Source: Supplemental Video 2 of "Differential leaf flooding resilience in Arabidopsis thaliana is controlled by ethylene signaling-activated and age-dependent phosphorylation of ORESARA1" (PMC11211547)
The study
The authors submerge whole Arabidopsis thaliana rosettes at about the 10-leaf stage and study how leaves of different ages respond, testing ethylene signalling, oxygen sensing and the NAC transcription factor ORE1 (ORESARA1), previously linked to leaf senescence.

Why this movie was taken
To compare a wild-type (Col-0) plant with an ore1-1 knockout plant under complete submergence. The view shows two potted rosettes side by side from above. The frames carry no labels; the order of names in the caption suggests Col-0 left and ore1-1 right, but this is not stated. Colours are ordinary camera colours, with no fluorescent marker. The caption says dark; the methods say the videos were shot at very low light (1 PAR), one image every 30 min over 2 weeks. The file has 672 frames, about half apparently duplicates, so the time per frame is uncertain. No clock or scale bar is visible in the frames supplied. In the paper, leaves are numbered by order of emergence (3-5 'old', 6-8 'young').

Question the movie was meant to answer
How do the colour and condition of the leaves change during submergence, in which leaves and when, and do the two plants differ?

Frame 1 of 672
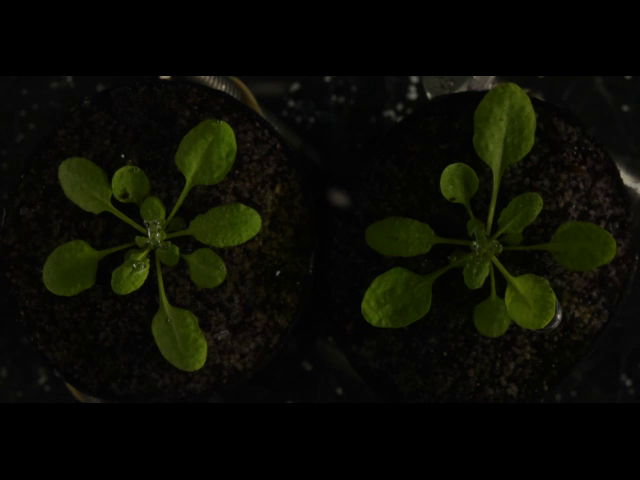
Each rosette is a series of leaves of different ages around one shoot apex. The small, round-bladed leaves are probably the first true leaves, larger blades on long petioles came later, and the youngest leaves still crowd the centre. In light, mature leaves export sugar to the apex and roots; as they age, they break down chloroplasts and send the recovered nitrogen to younger tissue.

Submergence disrupts this economy. Gases diffuse about ten thousand times more slowly in water than in air, so ethylene is trapped in the tissue and oxygen entry is restricted, while very low light leaves little photosynthesis to replace spent carbohydrate. In other work, ethylene signalling through EIN2 and EIN3 raises ORE1, which activates chlorophyll-breakdown and other senescence genes. The experiment asks whether leaf age sets the order of decline and whether losing ORE1 changes it. The left plant is probably Col-0 and the right ore1-1, but the frame does not confirm this.

At the start, both plants look healthy: blades of every age hold chlorophyll and are expanded, with no yellowing or collapse. Bright beads at each apex are probably trapped gas. The dark spot on one small round leaf per plant is probably a mark or blemish, not senescence.

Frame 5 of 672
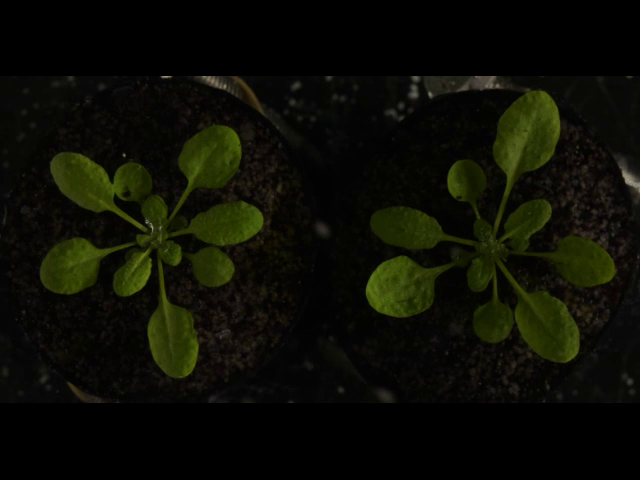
Both plants are still in the mechanical phase of submergence, as the shoots settle into water before any leaf declines. In the right plant, a large blade that held a gas bubble at its margin has lost it and now reaches further from the apex, probably because it was tilted and has swung flatter. The rest of that rosette turns slightly clockwise together, which suggests the buoyant shoot shifted as a unit on its hypocotyl rather than each petiole growing. In the left plant, an upper blade also shows more of its length. The beads at both apices thin out as trapped gas escapes or dissolves.

In other work, ethylene trapped underwater can bend Arabidopsis petioles upward, but that should foreshorten the blades, and no consistent foreshortening appears here.

All leaf ages keep their chlorophyll and firm blades. Any early ethylene or low-oxygen signalling is invisible at this scale, and the two plants show no difference attributable to ORE1.

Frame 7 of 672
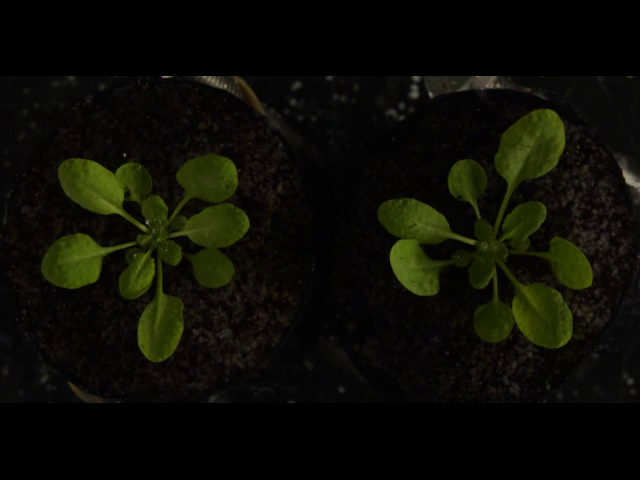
Both rosettes are now changing the posture of their larger leaves. Blades on long petioles end closer to the apex all around each plant, while the small, round, probably older leaves barely move. Since leaves cannot shrink this way, they have probably tilted out of the viewing plane. The lower-left blade of the right plant also looks curved or twisted, so bending within the blade contributes there.

The earlier note's lack of consistent foreshortening no longer holds. Upward bending (hyponasty) is a good candidate: in other work, trapped ethylene makes cells on the lower side of the petiole elongate faster, and petioles that can still grow respond most. From above, though, raised leaves and drooping ones look alike, and daily leaf movement, buoyancy or water motion could add to the shift.

Blades stay green and firm, and the brighter ones probably just face the light differently. Both plants move, so nothing here points to ORE1.

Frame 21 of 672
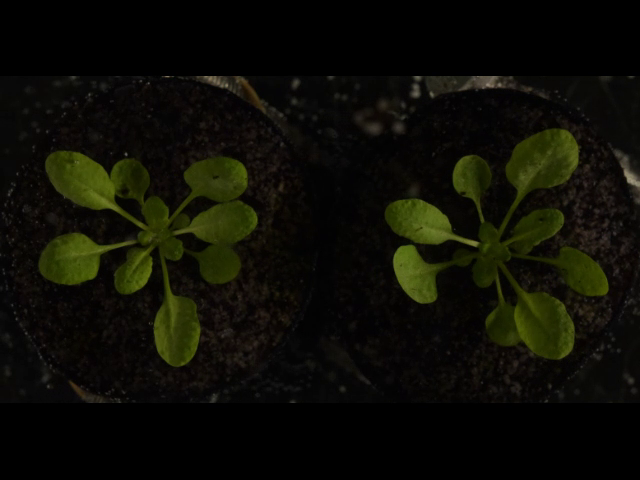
The larger leaves first continue tilting, then partly reverse. The strongest foreshortening comes early in this interval, when the left plant's upper-left blade looks short and the right plant's curled lower-left blade turns nearly edge-on. Both then show more surface, and several blades reach outward again; the right plant's uppermost blade stays closer to its apex than before. The left plant's lowest blade also swings sideways while its neighbours do not follow, so its petiole probably bent or twisted on its own.

A rise followed by relaxation fits ethylene-driven hyponasty, which in Arabidopsis often peaks within hours. A daily leaf rhythm fits too, as does lost buoyancy, since the trapped gas beads at both apices disappear as the leaves begin to open out. The movie cannot separate these.

Leaves of every age remain green and firm. New dark specks on single blades look like debris or blemishes, not spreading senescence. Both plants move similarly, giving no sign of an ORE1 effect.

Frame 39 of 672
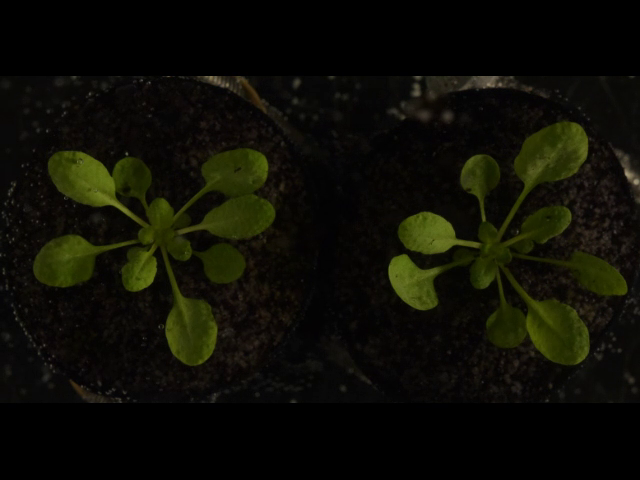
The larger leaves keep opening out, but some now also rock back and forth between successive images. In the left plant, the two right-hand blades end further from the apex and show more petiole, and the lowest leaf continues its sideways swing, mostly late in the interval. In the right plant, the uppermost, right and lower-right blades also reach outward. Its upper-left blade shortens and lengthens in alternation, changing its reach by roughly a tenth each time, and ends in a short phase, so it is not steadily curling.

Relaxing petioles could account for the outward trend, perhaps with some petiole elongation, but a top view cannot separate them. The rocking is a different process: it reverses from image to image, differs between leaves and spares the small round leaves. Water movement, or gas bubbles now beading on the pots and a few blade margins, probably tugs blades on long, flexible petioles; rapid petiole bending is less likely.

No age class is yellowing. The faint grey patch on the right plant's small round leaf is probably a drifting, out-of-focus object, not bleaching. Chlorophyll loss is not yet visible, and the differing movements of single leaves cannot be assigned to ORE1.

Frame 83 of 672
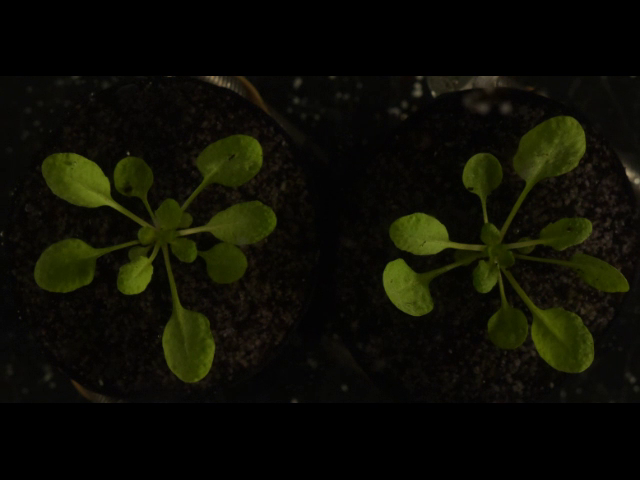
The larger leaves settle into a steady posture without any sign of decline. The rocking noted earlier first grows: the right plant's upper-left leaf alternates between long and short in successive images, its reach differing by up to about a third, while the uppermost and lower-right leaves and the left plant's right-hand leaf rock less. By about two-thirds of the interval this has died away, and the gas bubbles on the pots dwindle over the same period. That timing fits passive tugging by gas or moving water, and shows that the shortening seen earlier was not the start of collapse.

Underneath it, a slow trend continues. In the left plant, the lowest leaf reaches steadily further from the apex, with more petiole and blade in view, and the right-hand blades open out slightly. In the right plant, the lower-right leaf extends and the lower-left blade uncurls. Relaxing hyponasty, petiole elongation or both could do this. The joint foreshortening seen at the start does not recur, which argues against a daily leaf rhythm as its cause. The left plant's young central leaves also spread, through slow growth or opening.

Blades of all ages remain green and firm, so chlorophyll breakdown is still not visible in either plant. The grey patch has drifted off the right plant's round leaf and over its neighbour, confirming that it is not bleaching.

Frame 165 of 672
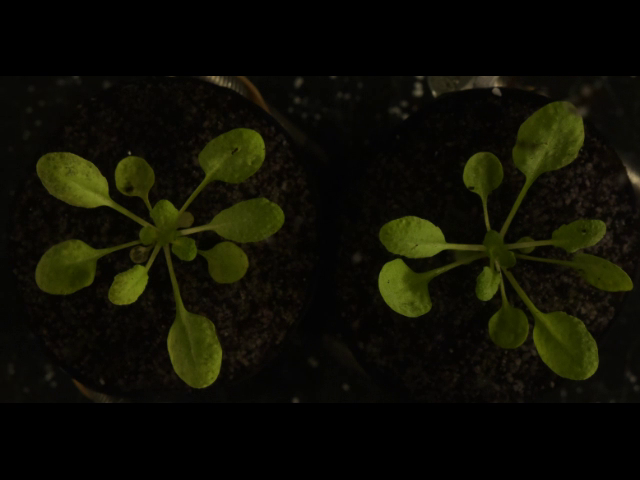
Chlorophyll loss has begun, and it shows first in the oldest organs of the left plant. Two small round blades on opposite sides of its apex turn from green to dull brownish-grey, the lower-left one first (by about mid-interval), then its partner. Their size and paired position suggest they are cotyledons, which earlier notes probably grouped with the young central leaves. Late in the interval the loss is already wider: the upper round leaf, the upper-left blade and the small leaf below the apex look paler and yellower, and most other blades lose about a tenth of their green-to-red ratio, while the central leaves barely change.

The right plant's probable cotyledons, partly hidden under petioles, still look green, and most of its blades lose less green. If it is ore1-1, this fits ORE1 promoting chlorophyll breakdown in aged tissue, but one plant of each and an unconfirmed identity make that tentative. Carbohydrate shortage or cell death could also contribute.

Several larger leaves in both plants reach further outward, through slow growth or flattening. The shifting dark patch on the right plant's largest blade is not a fixed lesion.

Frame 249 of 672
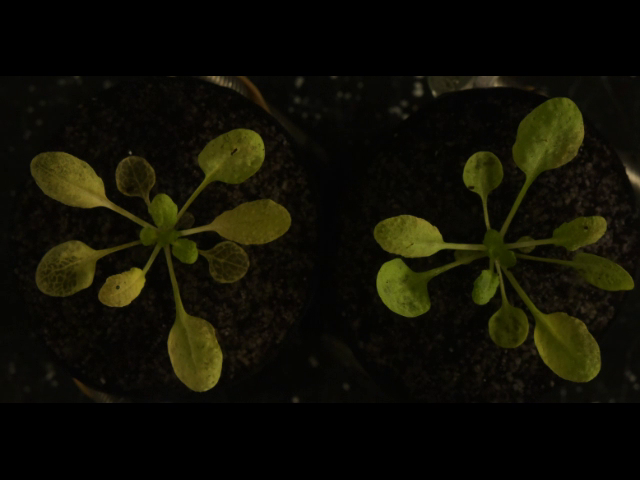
Decline now climbs the left plant's age ladder. After the cotyledons fade almost from view, the two small round leaves, probably the first true pair, turn see-through with their vein network exposed: the upper abruptly by mid-interval, its partner patchily afterward. The left-hand blade follows near the end. The other larger blades are yellowing instead, close together in time, the upper-right one least, while the central leaves stay green.

These look like two processes. Yellowing means chlorophyll is lost faster than carotenoids. Translucency probably means mesophyll cells are dying and leaking, so fluid fills the air spaces between the veins first. The small toothed leaf below the apex yellows as early as much older leaves, so among the larger leaves yellowing does not follow age strictly.

The right plant lags but is not exempt: its cotyledons pale, its upper-left and lower-right blades yellow late, and its round pair develops the first dark mottles near the end while staying mostly opaque. If it is ore1-1, losing ORE1 delays decline rather than preventing it, with other senescence regulators or starvation probably continuing. Sparing of young leaves in both plants suggests age-linked protection beyond ORE1.

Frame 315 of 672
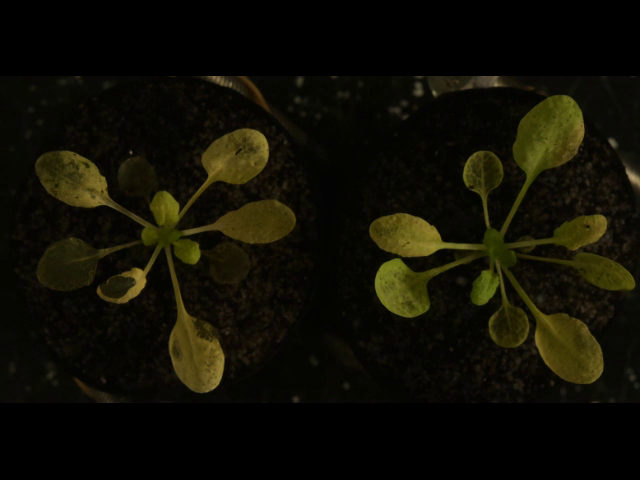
The left plant's older leaves are passing from yellowing into tissue breakdown. Its round pair darkens almost out of view, and the left-hand blade follows, losing its pale vein network. That network was probably air-holding tissue beside the veins, which flooded last.

In the small toothed leaf, a speck grows into a sharp-edged dark patch, merges with a second one and takes most of the blade. Dark patches also appear late in the upper-left and lowest blades. Such spread from separate points suggests cells dying and leaking water into neighbouring air spaces; microbial rotting could contribute, and yellowing alone would not look like this. The upper-right blade has now yellowed, and the central leaves turn yellow-green, the upper one furthest, around a core that is still green.

The right plant follows later: its mottled round pair becomes net-veined and most larger blades yellow, with the uppermost and lower-left blades only partway there. Its centre and the small toothed leaf below its apex keep clear green. If it is ore1-1, this still fits delay, with young leaves outlasting older ones without ORE1.

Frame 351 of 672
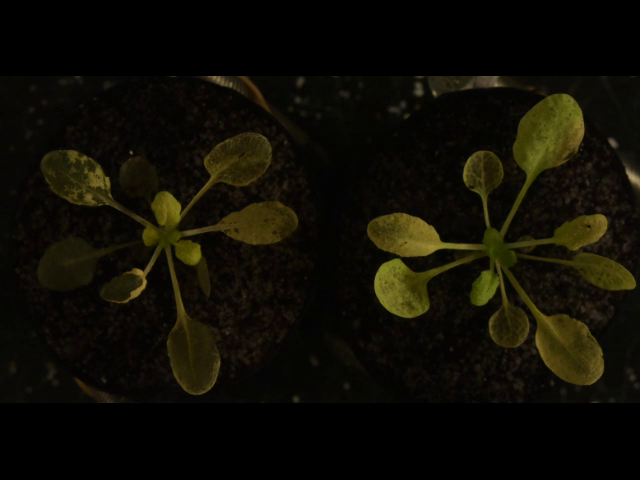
In the left plant, tissue breakdown now overtakes the larger blades. In the lowest blade, the dark basal patches widen and merge toward the tip; a pale vein network shows briefly ahead of full darkening, supporting the idea that air beside the veins floods last. The upper-right blade instead becomes net-veined almost all over, mostly late, so its mesophyll probably fails at many points at once. Dark areas join in the upper-left blade, and only a pale rim remains on the toothed leaf. The right-hand blade stays yellow and largely opaque.

The left-hand leaf's petiole dims too, suggesting that flooding reaches beyond the blade, while most other petioles persist. Late on, the lower-right round leaf appears to turn edge-on near the centre, probably because dead tissue has gone limp or detached.

The left centre keeps some green. The right plant's upper-right and lower-left blades yellow further, but its round pair remains net-veined without collapsing. If it is ore1-1, breakdown is delayed as well as yellowing, perhaps because cells keep reserves or membrane integrity longer.

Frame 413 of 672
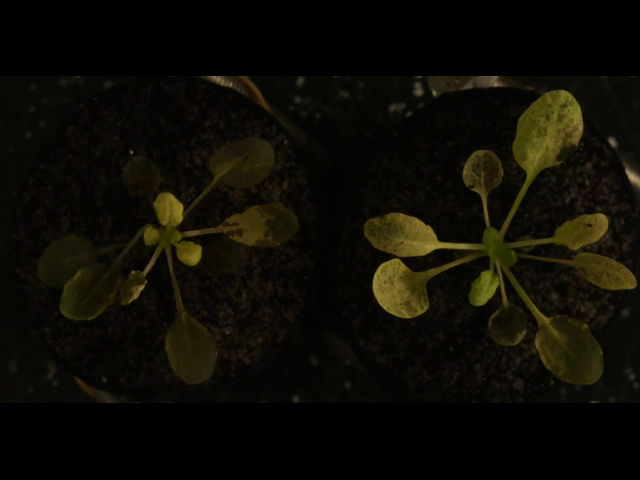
Tissue failure in the left plant now reaches the petioles. Dark, probably fluid-filled areas consume the last pale islands of the upper-left blade. By mid-interval its petiole has dulled and shortly afterward bends sharply near the base, dropping the blade over the dead left-hand leaf. Dying petiole cells have probably lost turgor, while a blade whose air spaces have flooded loses buoyancy. The lower-right round leaf, edge-on before, soon lies as a faint flat disc, so that turn was limpness or drift rather than disappearance.

The upper-right blade loses its net pattern and the right-hand blade darkens from its tip inward. The small central leaves yellow further but stay opaque and firm around a green core.

The right plant now enters breakdown too: its lower-right blade darkens progressively and its lower round leaf abruptly at the end, while more blades yellow. Its centre and small toothed leaf remain green. If it is ore1-1, losing ORE1 postpones death of old leaves without preventing it, and young leaves keep more chlorophyll.

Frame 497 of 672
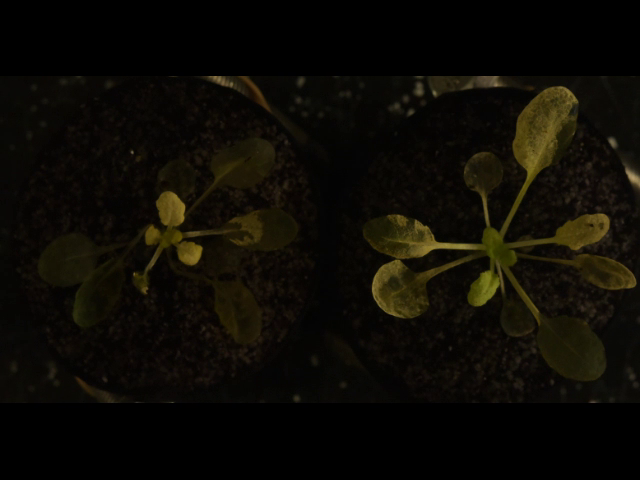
Tissue death in the left plant now takes away mechanical support. The lowest leaf's petiole dims and bends, and its blade swings sideways, turns edge-on, then settles dark and limp closer to the apex. Its petiole cells have probably lost turgor, leaving gravity or water movement to shift the blade. The toothed leaf shrinks to a crumpled remnant, while the upper round leaf shifts abruptly, probably because its dead petiole gave way. The central leaves stay opaque and upright, but little green remains around the apex.

In the right plant, the upper round leaf loses its pale veins and darkens, mostly from mid-interval, and the lower-right blade finishes darkening. Dark patches spread inward from the uppermost blade's margin and, late on, through both left-hand blades. Most petioles stay straight. The central leaves and the toothed leaf below the apex begin to turn yellow-green, though they remain opaque and the core is still green. If this is ore1-1, blade death is delayed and young tissue retains chlorophyll longer, but colour alone cannot show whether either apex could regrow.

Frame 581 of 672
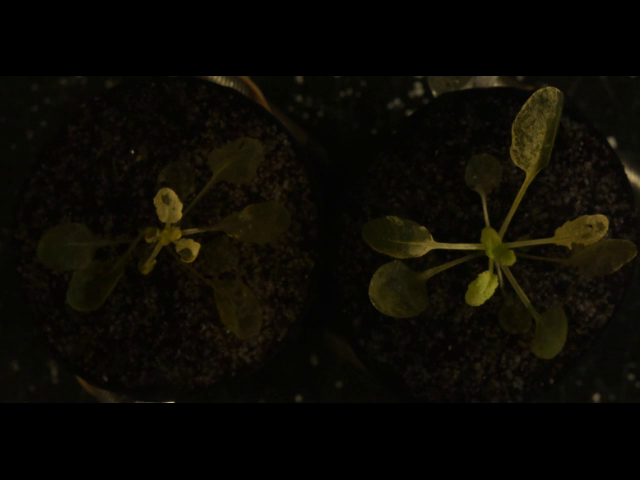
Breakdown now reaches the left plant's youngest visible tissue. A dark spot opens in the lower-right central leaf by about mid-interval and widens, then patches appear in the upper central leaf, while the last green tinge goes from the apex. The age gradient therefore delayed death in young leaves but did not prevent it, probably because local reserves or protective signalling ran out. The right-hand blade loses its last opaque island, and the toothed remnant folds toward the centre.

In the right plant, darkening nearly fills both left-hand blades, spreads along one side of the uppermost blade and overtakes the lower of the two right-hand leaves, whose petiole also dims. The already dark lower-right blade folds or turns abruptly before mid-interval on a still mostly straight petiole, so support probably failed near the blade base.

The right plant's central leaves and the toothed leaf below its apex also lose chlorophyll, turning distinctly yellow until only a small core keeps green, but they stay opaque and firm. If this is ore1-1, the contrast is now clearest in young tissue, where yellowing and breakdown both come later, though neither apex's viability is shown.

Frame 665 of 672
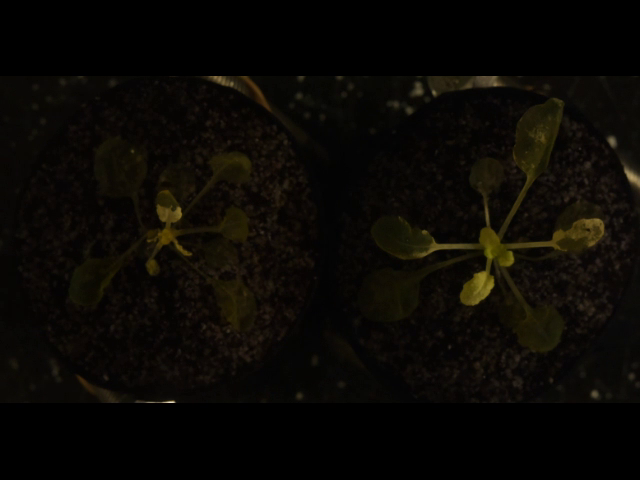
Death in the left plant has now spread through most of its young tissue. The lower-right central leaf shrinks to a limp, strand-like remnant by about mid-interval, and darkening, probably flooding of dead tissue, takes the outer half of the upper central leaf, leaving only its base opaque. No clear green remains at the apex. One dead left-hand leaf swings around its base, turning edge-on before lying flat again, the upper-right blade crumples and the right-hand blade folds late; all are probably limp tissue moved by water or gravity.

The right plant still loses its larger leaves. The uppermost blade's opaque tissue dwindles steadily to flecks, the dead lower right-hand leaf swings edge-on beneath its neighbour, and late on the lower-left blade fades and sinks as its petiole dims. The upper right-hand blade stays mostly opaque. Young tissue is yellowing here too: the toothed leaf and central leaves are now yellow, with at most an olive-green tinge at the core, yet they remain opaque and firm. If this is ore1-1, losing ORE1 postpones chlorophyll loss and breakdown in young leaves without stopping either; regrowth remains untested here.

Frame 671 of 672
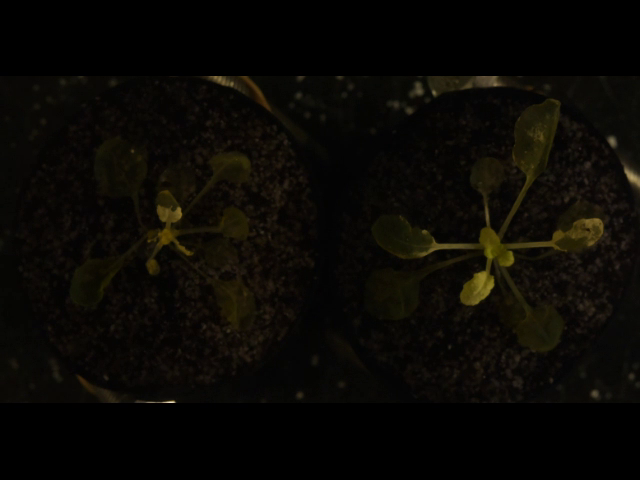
Neither plant's tissues progress visibly in this last short interval, so the movie ends with the pattern already described. Only dead blades move: the right plant's darkened lower-left blade ends slightly closer to its apex, and the left plant's right-hand blade partly unfolds. Blades without turgor probably shift passively with water or gravity, so neither movement suggests recovery.

The left plant keeps only scraps of opaque, yellowed young tissue around an apex with no clear green. The right plant has lost most of its older blades, but its upper right-hand blade remains partly opaque, and its toothed leaf and central leaves, though yellow, are still whole and firm around a core with a faint olive tinge.

If the right plant is ore1-1, losing ORE1 slows decline and helps young leaves most by the end, mainly by keeping them intact, since they too have lost most of their visible green. Young leaves still outlast old ones, so age probably has inputs besides ORE1. One plant of each, unlabelled, cannot establish this, and survival would need regrowth after draining.

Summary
The rosette's leaves share a limited supply of carbon and oxygen underwater, and decline passes broadly from old leaves to young. If the movie spans two weeks evenly, frame 165 is about day 3-4, 249 day 5, 413 day 8-9 and 581 day 12.

Until frame 83, all leaves stay green while larger leaves tilt and partly reopen, possibly through ethylene-driven petiole bending; some also rock from image to image, probably passively. By frame 165, the left plant's probable cotyledons lose their green. By 249, its round leaves are net-veined and most larger blades are yellow. Dark, probably flooded tissue then spreads through blades and petioles (315-497), and dead leaves go limp. Its central leaves yellow by about 351 and break down from about 540.

The right plant follows later: its central leaves yellow by about 550 but are still whole at the end. In other work, ethylene signalling raises ORE1, which activates chlorophyll-breakdown genes (PMC4517869); during submergence ORE1 accumulates in old and young leaves alike, and its phosphorylation in old leaves only could explain the age order (PMC13591405). Starvation and low oxygen probably contribute too. No molecular signal is visible here.

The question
Partly answered. Leaves yellow, become net-veined or patchily dark, then collapse, with cotyledons and the round pair yellowing first and central leaves last. Frame 249 shows the gradient best: the left plant's round pair is see-through while its central leaves are green. The plants clearly differ: green is lost roughly 50-120 frames later in the right plant's older leaves, but about 190-250 frames later in its central leaves. If left is Col-0 and right ore1-1, losing ORE1 delays decline, most in young leaves, but does not abolish the age gradient. Both centres are largely yellow by 671; the right one is intact, the left one mostly gone. Genotype positions are unconfirmed and there is one plant of each. The plant in Supplemental Video 1, probably wild type, yellows many of its larger leaves about as late as the right plant here and its centre at an intermediate time, so plant-to-plant or run-to-run variation is large. Frame timing is uncertain, and survival was not tested.

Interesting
1. Yellowing does not predict death order. The left plant's right-hand blade is yellower than its upper-right one at 249, yet stays partly opaque at 497, when the other is dark. Chlorophyll breakdown and cell death may be separately controlled. Moderately sure; measure chlorophyll and ion leakage in the same numbered leaves.

2. Blades break down in two patterns. Some, such as the round pair, pass through a net-veined stage; others, such as the left toothed leaf, darken from a spreading patch. Air beside the veins may flood last as dying mesophyll leaks. The patterns are clear, the cause uncertain; image gas spaces by micro-CT with viability stains, and compare sterile plants to test for microbial rotting.

3. Yellowing may be stepped rather than smooth. Following the leaf spiral (about 137-140 degrees per leaf on average) suggests leaf numbers: the left toothed leaf is probably leaf 8, but the right plant's small toothed leaf is leaf 9, so they are not counterparts. On this numbering, leaves 3-8 yellow within about 30 frames of each other in the left plant and 90 in the right, out of strict age order, whereas leaves 9-10 follow about 60-110 frames later in the left and 190-300 in the right. ORE1 may matter most beyond that boundary. Low to moderate confidence; track emergence order in many plants and measure ORE1 protein and phosphorylation leaf by leaf.

